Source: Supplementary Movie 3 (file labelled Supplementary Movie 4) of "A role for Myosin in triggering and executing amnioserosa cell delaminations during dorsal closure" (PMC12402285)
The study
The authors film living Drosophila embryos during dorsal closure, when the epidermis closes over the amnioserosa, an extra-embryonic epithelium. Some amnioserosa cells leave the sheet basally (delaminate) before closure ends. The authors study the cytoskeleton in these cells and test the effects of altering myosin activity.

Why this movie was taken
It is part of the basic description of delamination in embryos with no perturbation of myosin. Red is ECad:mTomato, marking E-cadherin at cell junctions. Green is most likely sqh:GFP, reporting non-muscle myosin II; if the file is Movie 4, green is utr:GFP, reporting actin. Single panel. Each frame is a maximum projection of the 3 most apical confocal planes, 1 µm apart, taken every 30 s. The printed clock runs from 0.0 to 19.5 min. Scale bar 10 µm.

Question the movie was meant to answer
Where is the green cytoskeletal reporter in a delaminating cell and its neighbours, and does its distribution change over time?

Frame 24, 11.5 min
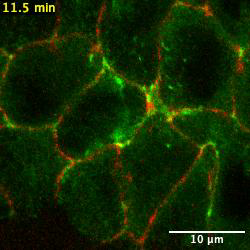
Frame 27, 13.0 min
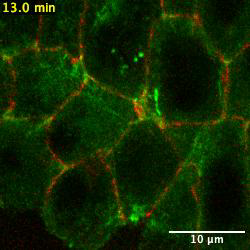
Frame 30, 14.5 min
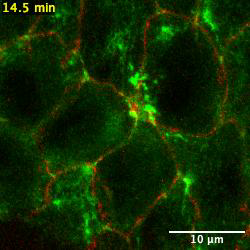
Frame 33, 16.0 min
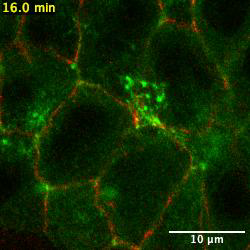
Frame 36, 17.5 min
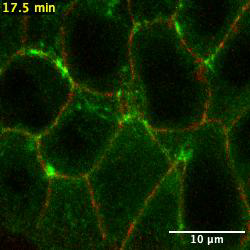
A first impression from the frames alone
Bright round puncta appear away from the exit site and a similar cluster gathers beside it, possibly an arriving phagocyte or engulfing neighbour. Round reporter puncta, with no obvious matching E-cadherin, lie within an otherwise dark cell at 12.5–13.0 min, mostly 7–10 µm from the remnant. Similar ones lie near the remnant by 13.5, along the nearby border at 14.0, then in a dense cluster at 14.5–16.0. If they are one population, the speed is about 5 µm/min, which is plausible for cortical flow or a crawling cell. In other work hemocytes clear amnioserosa cells, and a ubiquitous reporter should label them. The possibility that this is another cell or its protrusion beneath the sheet is a guess. Cortical foci of neighbours, the sinking cell's own blebs or material outside the apex are alternatives. Linking puncta between frames is uncertain at 30 s.

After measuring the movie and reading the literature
Myosin dots gather around a sinking cell
In one fly embryo, round myosin dots appear within the outlines of cells bordering a sinking cell and then a dense cluster forms at the exit site; the paper's own single-plane image puts that cluster about 2 µm below the surface, and nothing in the films identifies an arriving scavenger cell, although no test here could name the owner of the dots.

The tests that would decide whose dots these are could not be run: there is no membrane label confined to the dying cell, no hemocyte marker and no raw stack. What follows concerns one delaminating cell in one embryo.

As that amnioserosa cell leaves its sheet, bright round myosin dots appear in the outline of the cell above, and later a dense group lies at the exit point. The dots are real. In frames 26 and 27 the brightest stand 33 and 41 robust standard deviations above the dark interior, 7-10 µm from the remnant, with no visible E-cadherin partner. Spots in dark interiors are about three times commoner in frames 22-30 (24 in 2029 µm2) than in frames 1-19 (12 in 3145 µm2), then fall to 3 in 1513 µm2. That window was chosen after viewing, about 9 of the 24 spots lie away from the site, and frame 7 alone has four.

The story of arrival is weak. Bright bodies already sit at the right-hand neighbour, about 3 µm from the remnant, in frames 20-21, and spots lie in both neighbours in frames 23-25. One pairing would give about 7 µm/min, but no pairing is unique and the tissue also shifts.

The paper's single planes explain the cluster's place. Near frame 30 the apical plane shows a vertex, the plane 2 µm below holds the cluster, and the side view shows bright columns beneath. An earlier deep plane has dashes and a ring under the right-hand neighbour, laid out like frame 22 (matched by eye). A three-plane projection prints such deeper material inside neighbours' outlines; the legend of Fig. S3 says as much. The authors call these MyoII puncta of delamination.

Rounded dots also occur at one delaminating cell in each of two other movies, with an actin reporter and a Rho sensor. Far dots that then gather are clear in neither. I infer that the cluster belongs to the sinking cell (about 75%); for the far dots this is only about 45%, against about 35% for foci of the neighbours. No published plane shows the far dots, so their depth is unknown.

A hemocyte is possible, since macrophages engulf basally extruded cells in fly embryos, but no outline, moving body or marker supports one here: about 4%, not excluded below the imaged planes. Uptake by neighbours is about 8%.

The observation stands; its main part is already in the source paper, and the phagocyte reading is unsupported. What remains is a few outlying dots in one movie. Images of Figs S2 and S3 could not be displayed.

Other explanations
1. Neighbours' own cortical or subapical myosin foci: about 35% for the far dots, 12% for the cluster. For: neighbours pulse myosin throughout. Against: pulses are mostly large fibrous patches, whereas these are compact dots, threefold commoner in frames 22-30 (post hoc window).
2. Engulfing neighbour or uptake of shed fragments: about 8%. For: ring-like bodies in frames 22 and 40, shell of dots in frame 34. Against: no membrane or phagosome marker; rings equally fit blebs.
3. Arriving hemocyte: about 4%. For: macrophages engulf basally extruded cells in fly embryos, and a sqh reporter should label them. Against: no cell outline or coherent moving body; bright bodies already lie about 3 µm from the site in frames 20-21. Not excluded: only the top three planes are seen.
4. Debris above the sheet: about 5% for the far dots, 1% for the cluster. For: dashes and arcs in frames 23-24 could be moving particles. Against: D' and D'' put comparable material at -2 µm, though not the frames 26-27 dots.
5. Noise or compression: below 1%; 33-41 SD dots.

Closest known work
PMC12402285 (source; opened) is nearest: same cell, same cluster, placed subapically and described as MyoII puncta. What is left as new: only the outlying dots within neighbours' outlines in one movie, with unknown depth and owner.
PMC10108703 (opened, passages): fly embryos almost always extrude dying cells basally and macrophages engulf them; no such puncta in the passages read.
PMC5742343 (opened, passages): review naming macrophages, glia and epithelial cells as fly phagocytes; no amnioserosa case in the passages read.
PMC9574642 (opened, passages): amnioserosa review; no hemocyte-clearance passage found.
PMC5520696 (opening of abstract only): follicle polar cells enveloped by neighbours before apoptotic extrusion; different tissue.
PMC7262594 (opening of abstract only): embryo macrophages use two engulfment modes; no link to this site.

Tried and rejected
Whole-field round-spot counts: not specific, spots in every frame; replaced by dark-interior counts, whose window was chosen post hoc. Linking dots between frames: not unique at 30 s. Perturbed Rho-sensor movies as controls: dots throughout. Figure-to-frame matching was by eye only: D' resembles frame 22 while C' resembles frames 20-21, so the -5 min frame is not fixed. Supplement images could not be displayed.

